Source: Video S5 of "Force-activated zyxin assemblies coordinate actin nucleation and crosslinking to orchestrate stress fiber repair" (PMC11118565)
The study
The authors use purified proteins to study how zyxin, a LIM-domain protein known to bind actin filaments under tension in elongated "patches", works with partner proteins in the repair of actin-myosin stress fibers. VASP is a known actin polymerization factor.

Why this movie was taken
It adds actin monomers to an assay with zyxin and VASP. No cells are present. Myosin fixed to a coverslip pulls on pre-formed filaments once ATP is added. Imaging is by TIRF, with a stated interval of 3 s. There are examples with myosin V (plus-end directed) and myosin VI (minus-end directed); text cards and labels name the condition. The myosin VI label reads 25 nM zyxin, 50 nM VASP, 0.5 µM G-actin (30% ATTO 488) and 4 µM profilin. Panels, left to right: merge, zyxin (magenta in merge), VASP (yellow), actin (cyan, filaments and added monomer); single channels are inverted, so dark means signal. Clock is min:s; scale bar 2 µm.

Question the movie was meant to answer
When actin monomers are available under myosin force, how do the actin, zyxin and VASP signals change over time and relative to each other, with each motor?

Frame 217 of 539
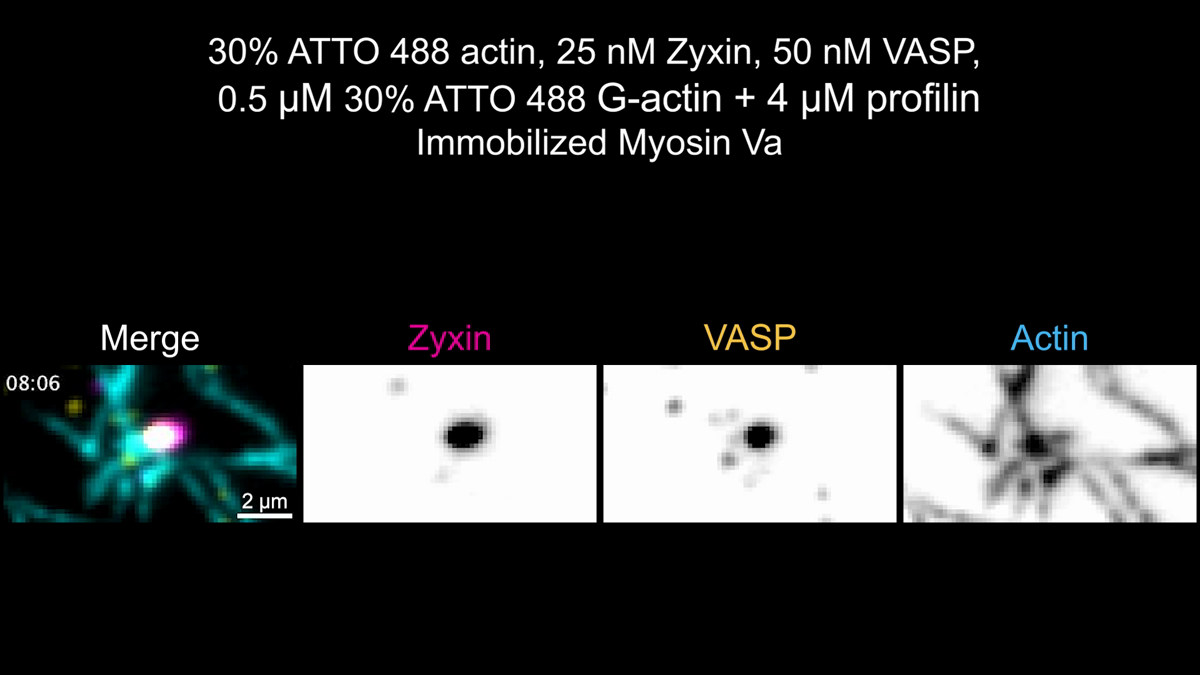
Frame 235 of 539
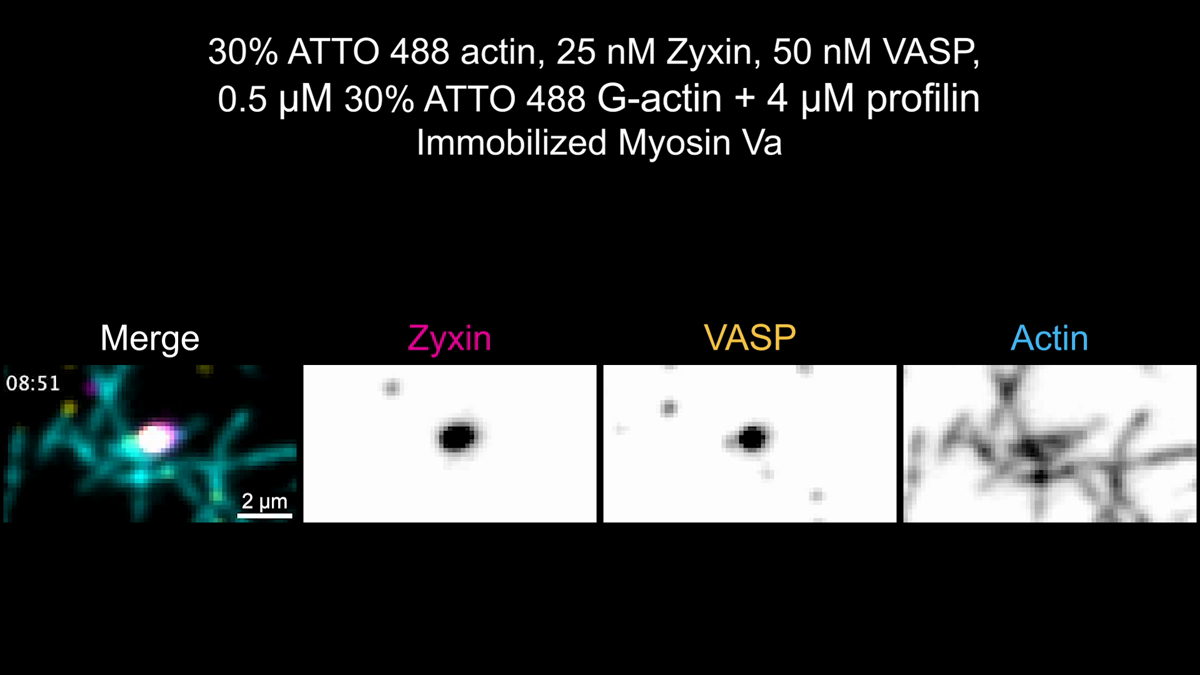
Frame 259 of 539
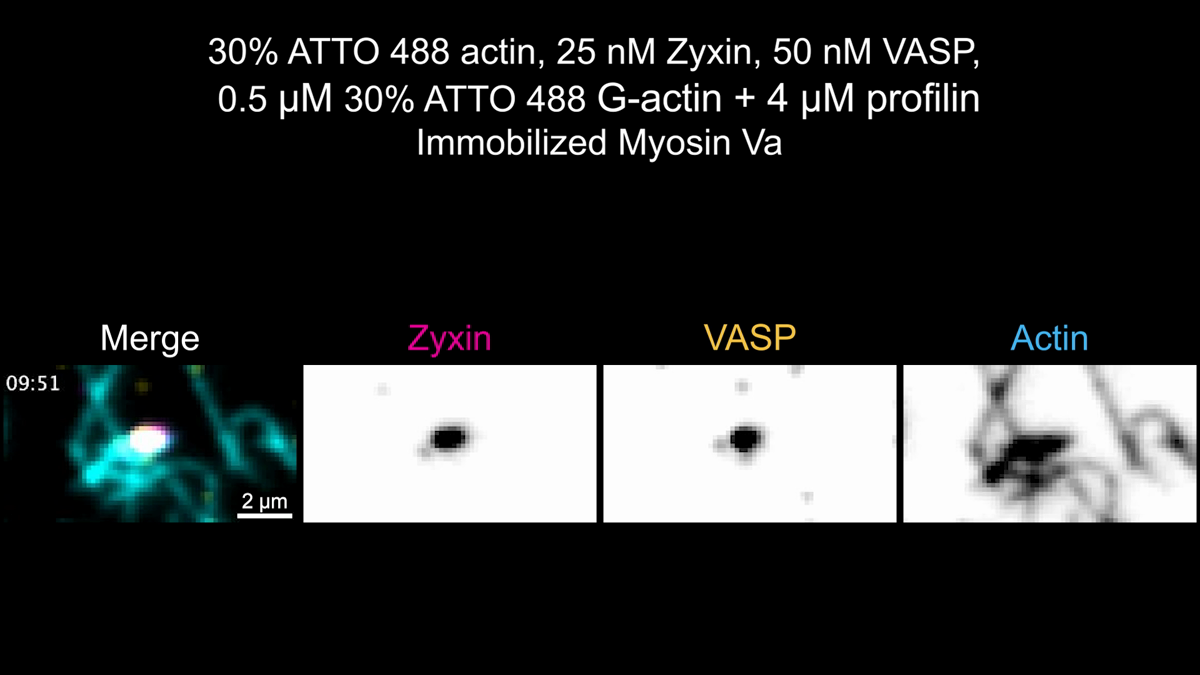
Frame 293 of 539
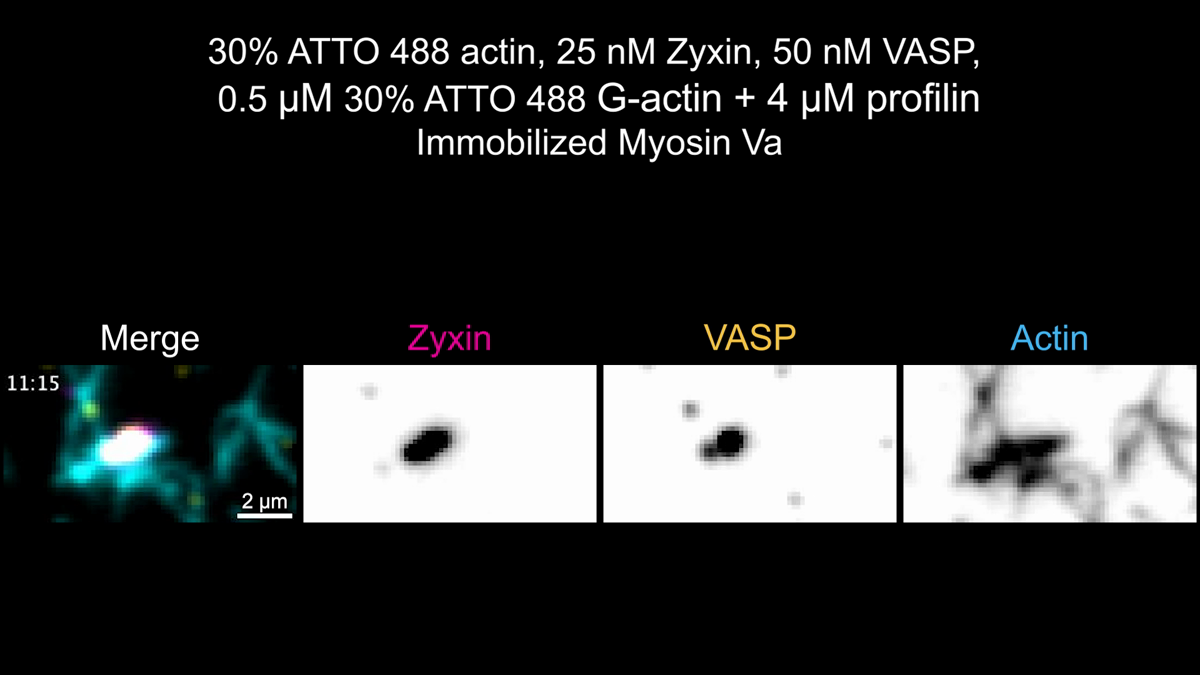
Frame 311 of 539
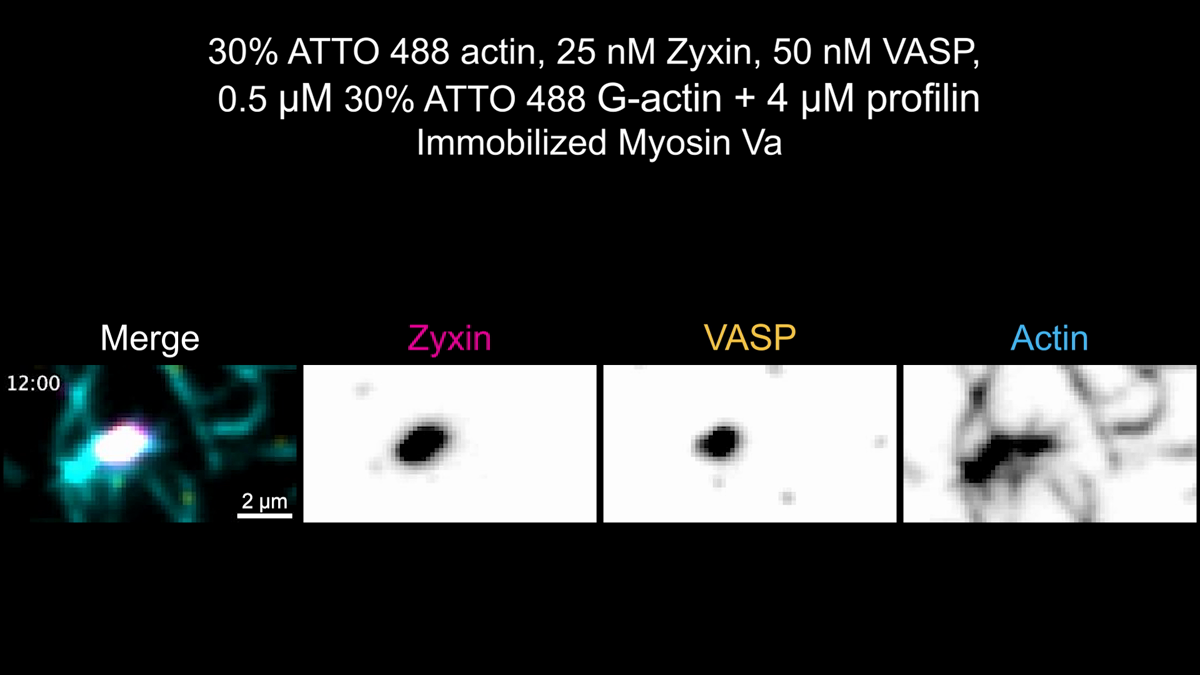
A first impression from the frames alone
Zyxin patch enlarges only after a bundle joins, in the order actin, VASP, zyxin, and then stays enlarged. Seen: actin over the patch steps up at 09:42-09:45. A VASP lobe then strengthens along the dense band, zyxin fills in the same lobe by about 10:30, and the larger elongated zyxin domain is still there at 13:24. Zyxin had kept nearly the same size for 9.5 min before this. The order is the reverse of the expected recruitment chain, in which zyxin comes first and recruits VASP. Inference: VASP-crosslinked actin may create loaded sites or multivalent contacts that hold zyxin, a positive feedback with memory. Because the patch does not shrink back, the size change looks like a switch rather than tracking of instantaneous force. It happened once.

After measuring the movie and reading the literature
Zyxin patch gains a lobe after filament capture
In one event, a zyxin patch gained a second zyxin-rich lobe about 9 seconds after a new actin filament joined it and then stayed enlarged, but which of zyxin and VASP came first depends on the threshold used, so a reversed order of arrival is not shown.

Two things the claim needs cannot be tested here: the load on the captured filament, and whether the enlarged patch would persist once force stops. One test that could be run, the order of arrival, came out divided.

What is seen is a single event. A zyxin patch pulled by myosin V keeps nearly the same size for nine and a half minutes, then enlarges from 740 ± 50 to 1377 ± 67 px and is still 1349 px at the end. A reference zyxin spot does not change, so a focus or gain jump is unlikely. At 09:42 a long filament reaches the focus, and by the next frame the actin band over the patch saturates.

About nine seconds later a zyxin lobe appears beside the patch. Zyxin leaves its baseline one camera frame before VASP, in 3 of 3 region sizes. At half-rise the order flips, and VASP leads by two camera frames, again in 3 of 3. With saturation, unknown display gains and flickering VASP, one event cannot establish a reversed chain. The first reader's own refutation test, zyxin rising before or with VASP, is met at onset but not at half-rise.

Some measurements favour the first reader. A faint VASP spot sat at the future lobe for over three minutes. In Movie S2, zyxin leads VASP at all 6 levels in one zoom, but the other is mixed and starts with zyxin already present. The faint VASP spot did not bring zyxin until the filament came. The paper's mutants leave zyxin patch lifetimes nearly unchanged (Fig. S2B), although that is not a test of growth.

My best account is ordinary zyxin assembly on newly captured actin, with VASP joining almost together. A small zyxin cluster landing beside the patch is the main rival: the lobe begins as a barely resolved second maximum and appears within one three-second interval. No zyxin rider was seen on the incoming filament, but a landing between frames is not excluded.

More actin alone is not clearly enough. None of 6 earlier, smaller actin steps enlarged this patch comparably, and in the myosin VI clip zyxin fell while actin rose over frames 400-430.

No second capture-and-enlargement was found in 4 other movies, but three were only sampled. Persistence is not memory, because the motors keep pulling and the captured actin stays.

The paper shows this patch in Fig. 4B only to 405 s, before the event. Its Fig. 2G already shows zyxin patches widening while gathering VASP. What remains is one unreported instance of a known behaviour.

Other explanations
1) A small zyxin cluster, landing from solution or carried by the filament, docks beside the patch; about 0.25. For: abrupt appearance in one 3-s interval at a nearly fixed site; a possible zyxin signal near the edge at 250-251. Against: in the region searched below left of the patch, zyxin stays at 16-24 in frames 252-258, so no rider is seen; the lobe then brightens over about 15 s (65 at frame 259 to 240 at 265). Landing between frames is not excluded.
2) VASP-crosslinked actin holds zyxin (first reader's idea); about 0.1. For: earlier faint VASP spot; VASP lead at half-rise. Against: zyxin onset precedes the VASP step; the faint spot lasted minutes with little zyxin; Fig. S2B shows nearly overlapping zyxin patch lifetimes with and without VASP-binding mutants. That assay had no added monomer and measured lifetime, not growth, so it is indirect.
3) More actin alone enlarges the patch; about 0.05. Against: 0 of 6 earlier actin steps (12 units or more) with myosin V were followed by comparable zyxin growth (-49 to +87 px, against +447), though those steps were smaller (12-43, against 57). In the myosin VI clip zyxin area falls as actin rises over frames 400-430.
4) Display saturation, focus or drift makes the event; about 0.05. The reference spot does not change; saturation does limit timing.

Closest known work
PMC11118565 (opened; source) is nearest: same proteins and same patch; force-dependent zyxin patches that widen with time and recruit VASP (Fig. 2G), and alpha-actinin-mediated filament capture at patches. What is left as new is only one unreported instance of a patch enlarging just after a filament joins. PMC3749209 (passages opened): at stress fiber strain sites zyxin recruits VASP and alpha-actinin, and LIM domains are necessary and sufficient for its own recruitment; in cells, no capture event. PMC3711034 and PMC11009352: abstracts seen in search only.

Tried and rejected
Focus or gain change (reference spot). Drift (shared by channels). Duplicate frames (every sixth; limit timing). Bleed from the VASP core (mirror ROI lower). ROI size (4, 6, 8 px give the same onset order). A zyxin spot riding on the filament (none seen at 252-258). Actin gain as sufficient cause. My earlier statement that S2 supports zyxin first is narrowed to 1 of 2 zooms.

